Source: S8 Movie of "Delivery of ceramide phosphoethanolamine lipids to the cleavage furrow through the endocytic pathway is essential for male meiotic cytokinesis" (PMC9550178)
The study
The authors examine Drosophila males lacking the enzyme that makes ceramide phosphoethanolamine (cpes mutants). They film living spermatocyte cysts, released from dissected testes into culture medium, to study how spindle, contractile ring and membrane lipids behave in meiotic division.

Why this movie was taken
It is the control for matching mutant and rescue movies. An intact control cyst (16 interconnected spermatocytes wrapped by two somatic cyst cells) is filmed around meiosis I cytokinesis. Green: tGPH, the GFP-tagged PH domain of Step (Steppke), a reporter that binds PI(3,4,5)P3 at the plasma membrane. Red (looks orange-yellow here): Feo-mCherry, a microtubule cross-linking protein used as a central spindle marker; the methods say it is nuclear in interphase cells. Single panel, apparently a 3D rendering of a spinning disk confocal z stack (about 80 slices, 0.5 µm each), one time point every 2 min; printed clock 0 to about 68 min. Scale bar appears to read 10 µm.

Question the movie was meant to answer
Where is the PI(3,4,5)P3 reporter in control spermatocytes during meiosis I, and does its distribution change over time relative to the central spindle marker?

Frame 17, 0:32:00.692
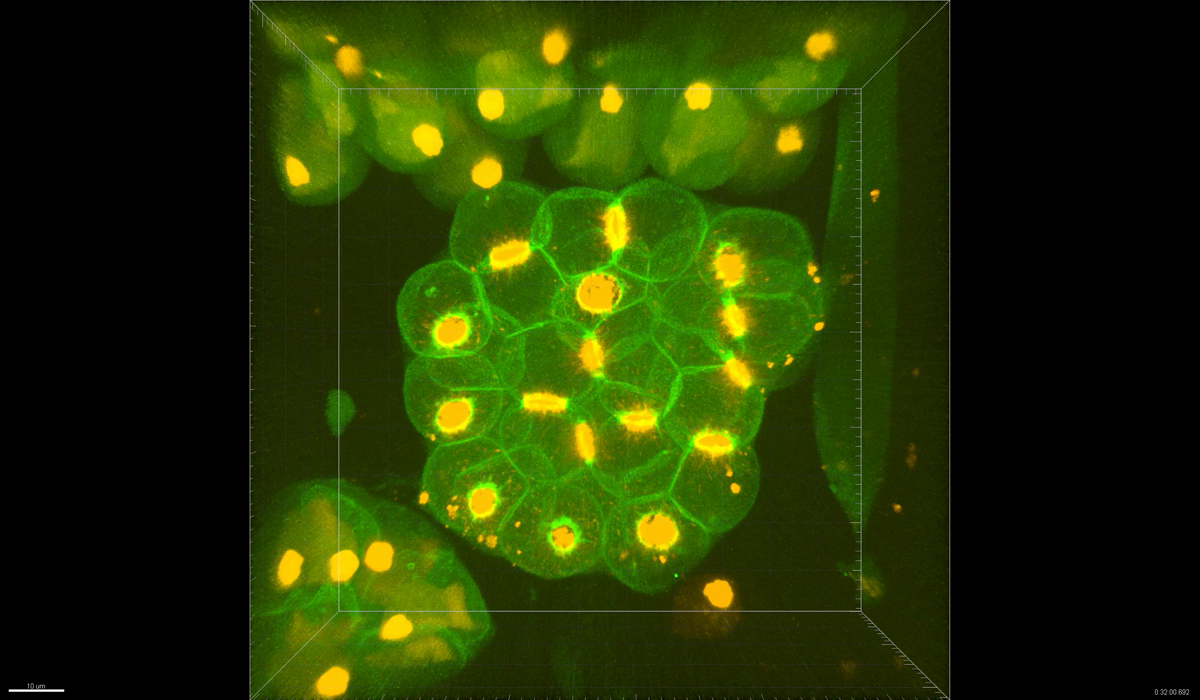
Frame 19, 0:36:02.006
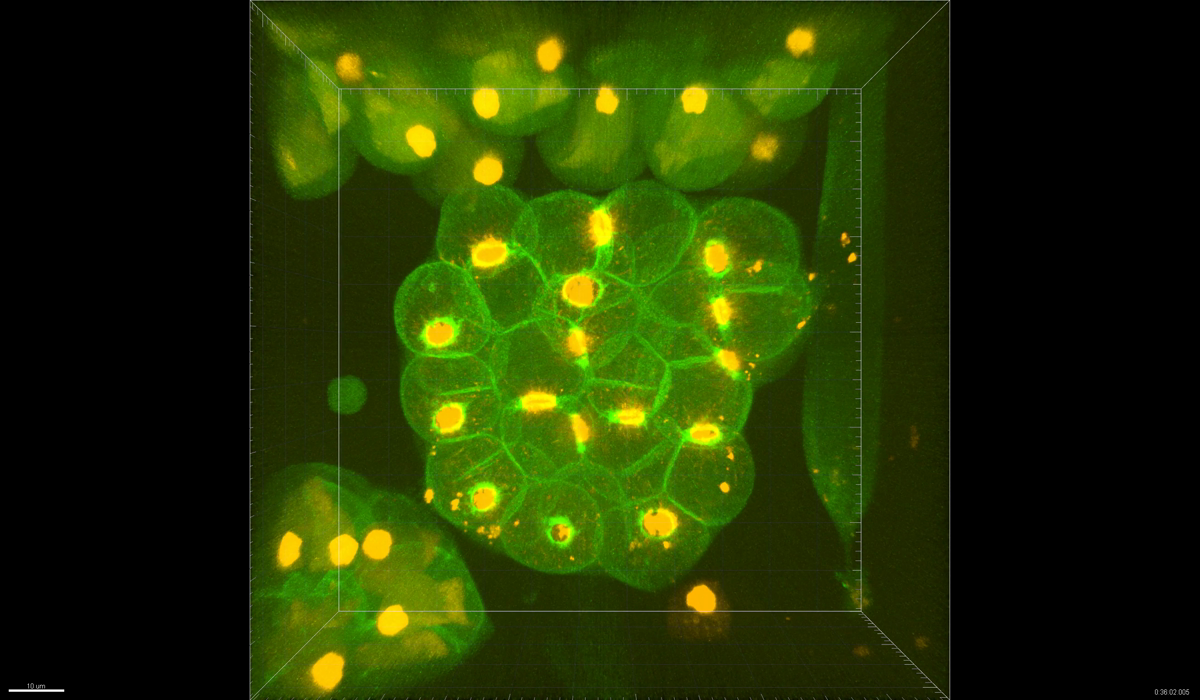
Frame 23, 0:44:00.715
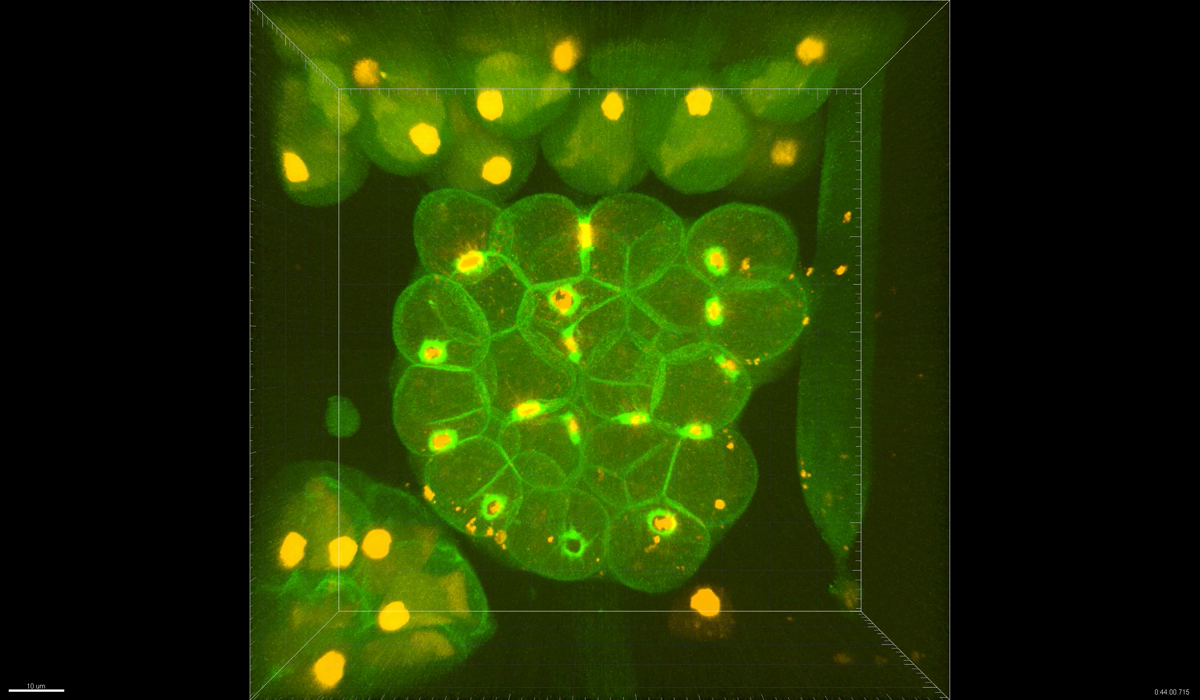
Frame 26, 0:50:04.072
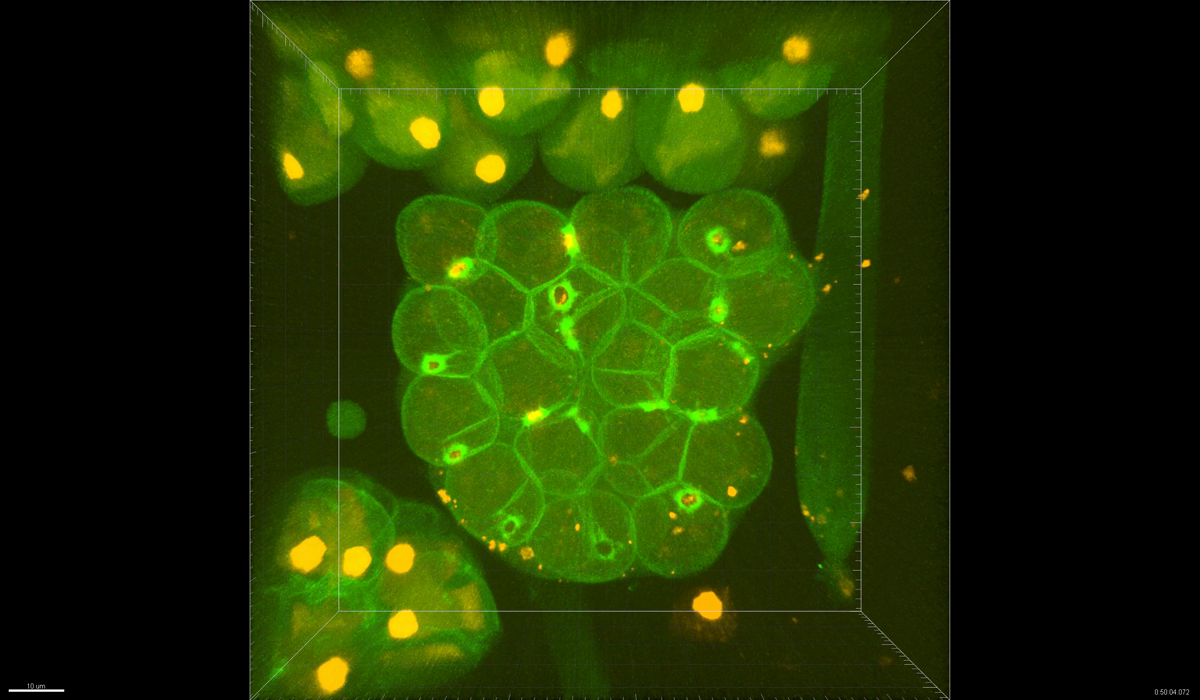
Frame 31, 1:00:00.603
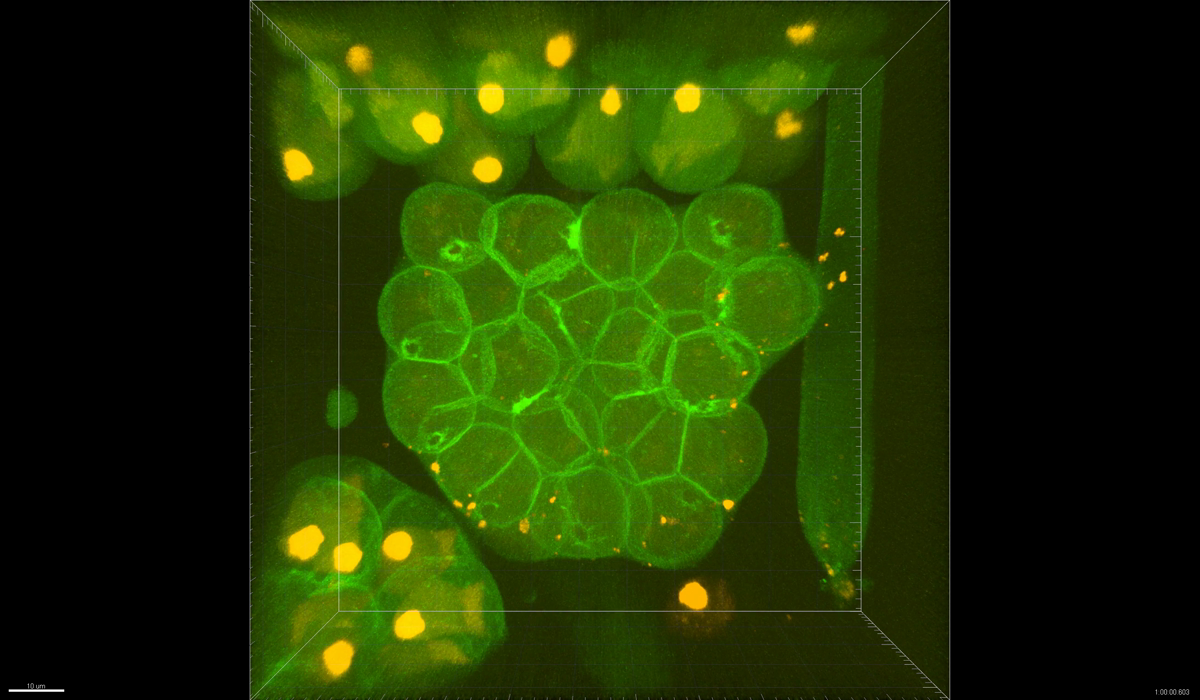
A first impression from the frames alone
PI(3,4,5)P3 reporter enrichment outlasts Feo, then switches off locally while the bridge stays open at about the same size. Seen: tGPH collars are strongest around frames 23-26, when Feo is fading or gone. In the lower middle leader the collar then dims clearly although its loop keeps roughly the same diameter. Cell contacts away from the waists do not dim. Order of loss does not follow order of furrowing: the large lower and central collars started later yet are lost or fragmented by about frame 31, while the left-hand loops remain. Inference: a separate late step, such as lipid phosphatase action, membrane removal or unfolding, may mark the change from furrow to stable bridge, timed cell by cell. Nothing in the background predicts a transient enrichment after midzone loss.

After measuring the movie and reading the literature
Lipid reporter fades from bridges that stay open
In one cyst of dividing fly sperm-precursor cells, a reporter for the signalling lipid PI(3,4,5)P3 gathered around the waists between daughter cells and, in seven of seven waists measured, lost at least half of its enrichment within about ten minutes after the spindle midzone faded, while most of the open rings kept about the same size.

Fly spermatocytes do not finish cutting apart; each furrow ends as an open bridge. Does the PI(3,4,5)P3 reporter tGPH, which gathers at the furrow, later leave that bridge?

What could not be tested comes first. No movie carries a true neutral membrane marker, or tGPH with a ring marker; nothing perturbs PI3K or PTEN; raw stacks were unavailable. The only other bridge-forming tGPH movie ends too early, so the loss is replicated in 0 of 1.

The observation holds within one cyst. I measured seven end-on collars of sixteen waists. All seven rose to about three times contact signal, and all seven lost half the enrichment after Feo had dropped to a quarter, on average 6.8 min later (SD 2.7). Six of seven reached 1.25 times contact or less by frame 35. Contacts did not dim. Diameter changed by 2 px or less in six of seven; the lower-left leader narrowed 20%. Loss follows Feo loss (Spearman 0.82, n=7), with lags near 10 min in the left cells and 3-5 min in three others. But the peak coincides with Feo loss, and by a cruder threshold three of seven lag only one frame. The fading is gradual and may be part of midzone exit, rather than a separate switch.

Is it lipid or membrane? The PI(4,5)P2 reporter makes no collar: shell-to-contact medians 0.27-0.49 in two movies, against 2.3-2.5 in S8. That argues against extra membrane alone. However, tGPH in the rescue movie reached only 0.39-0.97 by the same measure, and a review describes PI(4,5)P2 as furrow-enriched, so this comparator is imperfect. Myosin rings remain bright late in S2, in two of two inspected, but the spiky myosin halo retracts in the same window. Withdrawal of a ruffled zone is therefore a serious rival. The Steppke PH domain also reads Arf-GTP, so losing tGPH does not prove loss of the lipid. Phosphatase action and membrane removal are untested.

The paper reports furrow enrichment and one intensity per cyst; Fig 4, the text passages and the reviewer responses show no timing or loss. Nine searches found phosphoinositides at furrows and ring canal work, not this step; the nearest opened paper is the source itself. What is left as new is reporter loss from seven still-open bridges of one control cyst. I rate the fading confirmed, the 'switch' reading partly supported, and the result a modest lead.

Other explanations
1) Collapse of a ruffled membrane or cortex zone beside the ring (about 0.35; may coexist). For: flares on tGPH collars; in S2 the wide, spiky Sqh-GFP halo retracts as Feo disappears, pixels above 150 being 14,060, 9,445, 6,724 at frames 34, 38, 43; LL narrows. Against: no such collar with the PI(4,5)P2 reporter. Not tested with a neutral marker.
2) tGPH follows Arf or actomyosin, not lipid (a possible cause within the best explanation). For: Step PH residues that bind Arf-GTP matter, while PIP3-site mutation had no apparent effect on GFP-Steppke at embryo furrows (PMC4640550); the source cites actomyosin-driven Steppke accumulation. Against: the narrow myosin ring persists, in a different cyst.
3) Tilt or movement out of view (about 0.1). For: fixed-view rendering; C1 may be lost this way. Against: loops remain visible in most end-on cells and seven collars in different positions behave alike. Raw stacks needed to exclude.
4) Bleaching, display change, colour bleed (under 0.05). Contacts steady; collars are bright when Feo is already gone. Uncalibrated unmixing does affect the rise, less the fall.

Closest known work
Nearest: PMC9550178 (source, opened): same reporter, cells and movie; reports tGPH enrichment at furrows. Left as new: its timing against Feo and its loss from seven still-open bridges.
PMC4640550 (opened, passages): Steppke PH needed but not sufficient at embryo furrows, with Arf-GTP binding more important than PIP3 binding. Differs: embryo furrows, no bridge.
PMC8870657 (opened, passages): review of fly male meiosis; PI(4)P and PI(4,5)P2 at furrows, septins in contractile rings and ring canals. States PI(4,5)P2 is highly enriched at the cleavage site, which disagrees with the uniform PI(4,5)P2 reporter here. No PI(3,4,5)P3 step in passages read.
Title and abstract opening only: PMC4006750 (GOLPH3), PMC3758542 (Syndapin, PI(4,5)P2), PMC12886786 (PIPKIgamma, midbody), PMC3723691 (PP1beta, ring canals). None of these openings states this loss.

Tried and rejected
Bleaching rejected. Shell values for small Feo blobs (40-150 px) not used: red debris enters the class; they were 0.52 S8, 0.82 S10, 0.47 S5, 0.40 S7, so the S8 contrast is absent there. S10 ring: 188, 222, 226, 229, 217 at frames 29, 31, 32, 33, 34 as Feo fell from 236 to 38 by frame 32; no loss before the end, and tracking slips at 34. S2 tracking slipped at frames 28-37 and S2a probably again at 43; only clear later rings and pixel counts used. Correction to my first draft: nine literature searches were made, not ten.

